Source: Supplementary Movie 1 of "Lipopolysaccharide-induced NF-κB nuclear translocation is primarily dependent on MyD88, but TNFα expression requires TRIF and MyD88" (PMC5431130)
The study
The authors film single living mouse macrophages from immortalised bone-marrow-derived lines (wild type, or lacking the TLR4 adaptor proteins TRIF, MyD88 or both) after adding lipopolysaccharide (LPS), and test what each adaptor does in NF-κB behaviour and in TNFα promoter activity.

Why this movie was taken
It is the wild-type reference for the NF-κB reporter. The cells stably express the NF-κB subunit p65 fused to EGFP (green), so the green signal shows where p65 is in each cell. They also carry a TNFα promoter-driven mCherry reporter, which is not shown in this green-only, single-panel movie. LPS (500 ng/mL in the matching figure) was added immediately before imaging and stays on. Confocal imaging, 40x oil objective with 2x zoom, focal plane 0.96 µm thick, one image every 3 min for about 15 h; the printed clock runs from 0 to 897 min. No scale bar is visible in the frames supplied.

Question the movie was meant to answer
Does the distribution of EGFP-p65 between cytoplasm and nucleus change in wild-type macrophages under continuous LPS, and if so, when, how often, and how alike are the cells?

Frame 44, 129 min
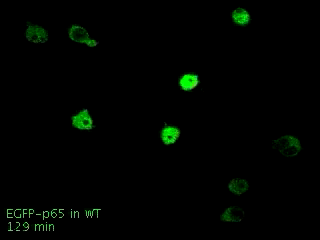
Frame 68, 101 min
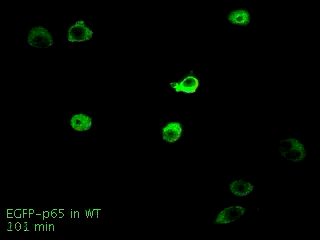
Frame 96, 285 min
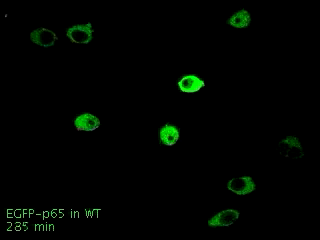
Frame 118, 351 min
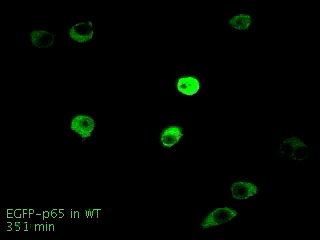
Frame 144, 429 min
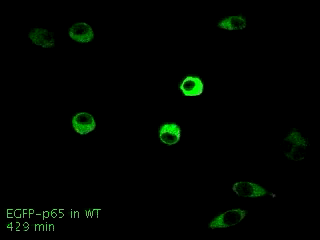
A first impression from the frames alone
The p65 cycles die down to the empty-nucleus floor, not to a middle level. Frames: in the below-centre cell the early troughs are shallow. At 102, 201, 255 and 333-357 min the emptied nucleus still holds visible EGFP-p65. From about 408 to 459 min it darkens further, then stays almost black to the end. The central nucleus follows a similar course: dim but textured at 201-279 min, partly dim at 510-590, and sharply black from about 717. So the troughs deepen as the peaks disappear. Established knowledge: a negative-feedback oscillator that damps under constant input usually settles at an intermediate level. Inference: here the drive itself seems to fade (IKK, TLR4 or active ligand), or IκB retention overshoots. Loss of rhythm at steady activation fits less well. The notes report damping but not this direction, which narrows the mechanism.

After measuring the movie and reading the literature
NF-κB finally leaves most nuclei, not step-by-step
In most of the seven measurable LPS-treated macrophages in this movie the NF-κB protein p65 ends up back outside the nucleus (six of seven at about 12 hours), but the troughs between waves deepened steadily in only one of the five cells with enough waves to judge.

Tests that this claim needs and that cannot be run here: IKK activity and IκBα after 4 h, fresh LPS at 8 h, z-stacks and a nuclear marker. The mechanism is therefore inference. The test that could be run, whether troughs deepen as waves shrink, came out mostly against the claim.

Under constant LPS, p65 enters the nucleus, cycles and then, in most cells of this field, stays outside. Of seven measurable wild-type cells, six are emptied at 700-765 min and five stay so to the end. The end state is thus confirmed. The path is not: of five cells with at least three troughs, one shows steady deepening, and that one is dim and was spreading. Three already have a deep first trough.

The cell on which the claim rests, below centre, has four equal troughs (0.40-0.47) until about 340 min, a smaller last wave, and then one exit to 0.16 by 438 min. Its cytoplasm stays steady and its nucleolus is visible as a dark hole at the shallow troughs, so p65 really stayed in the nucleus. Rounding in bright field comes later. The final level is close to that at 3 min, 0.14, so overshoot is not shown; that baseline is a single frame. The central cell goes deep, shallow, deep, with saturated cytoplasm. The left cell empties, refills near 660 min and ends part-filled. The upper-left right-hand cell becomes shallower with time.

In the TRIF-null movie three of three separable tracks are deep after the first wave, so damping there needs no deepening. A role for TRIF in trough height is a weak lead.

The simplest account is falling IKK drive relative to IκBα, but retention by accumulated IκBα is a fair rival: the paper's blot shows phospho-p65 persisting with plentiful IκBα at 240 min. mCherry timing does not follow p65 exit.

The paper already reports damping and suggests feedback above IKK; its plots stop near 450 min and score peaks only. Bulk RAW data show the return to baseline (PMC6234144), and a macrophage model explains raised troughs at higher IKK and an off state at low IKK (PMC8184127). What remains is a small single-cell detail, in seven cells from one field.

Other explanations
1. IκBα accumulation or retention with IKK still active: about 0.25. For: IκBα at 240 min looks above the 0 min band while phospho-p65 persists (Fig. S4; read by eye, not quantified); IκBα overexpressed from 10 h in RAW cells. Against: late level is near the 3 min level in the one cell where this could be read (0.14), so no overshoot is shown. The movie cannot separate this from reduced IKK.
2. Sectioning, flattening or rounding as main cause: about 0.1. For: footprints grow, worst in the one cell with steadily deepening troughs; no z-stack. Against, below-centre cell only: collapse at 390-440 min precedes the rounding seen by about 630 min, area is about 510-540 px across it, and the nucleolar hole test.
3. Bleaching or display clipping: about 0.05. Cytoplasm steady in below-centre, but falls from 135 to 73 in the left cell and 117 to 75 in the top right; clipping exaggerates blackness in dim cells.
4. Damping to a middle level at constant drive: not the end state in 6 of 7 cells at 700-765 min; the left cell (0.46 then 0.33) fits it.
5. Ligand depletion: untestable here.

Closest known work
NEAREST: PMC6234144 (opened at passages): LPS-treated RAW 264.7 in bulk; nuclear p65 raised to 10 h then at mock level, IκBα up from 10 h. Same end state. Differs: blots, 10 ng/mL, no single-cell troughs. 
PMC5431130 (source, opened): same cells; damping and upstream feedback proposed; no troughs, no p65 plot after about 450 min.
PMC8184127 (opened at passages): primary macrophages; LPS gives >4 h nuclear p65; model links IKK level to trough height and an off state. Differs: no 15 h tail in passages read.
PMC3536753 (opened at passages): transient and oscillatory single-cell LPS responses; trough direction not in passages read.
PMC3942427, PMC6418260: search abstracts only.
LEFT AS NEW: only the single-cell detail, in 7 cells of one field, that return comes at different times and usually without steadily deepening troughs.

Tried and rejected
Radius-3 disk fell into the nucleolus; replaced by radius 4. Peak heights are unreliable by a darkest-disk measure. Right-edge and far upper-left cells rejected: too faint, masks break up. Pooled frames (wild-type fraction <0.2 from 0.10-0.17 at 70-215 min to 0.80 at 700-800) are not independent and mix cells, so the gradual pooled trend is not evidence for gradual deepening within a cell. The two small TRIF-null tracks merge and count as one weak object. mCherry timing was dropped as support (see best explanation). My first draft called flat-then-collapse the general pattern; the per-cell count gives 1 of 5.

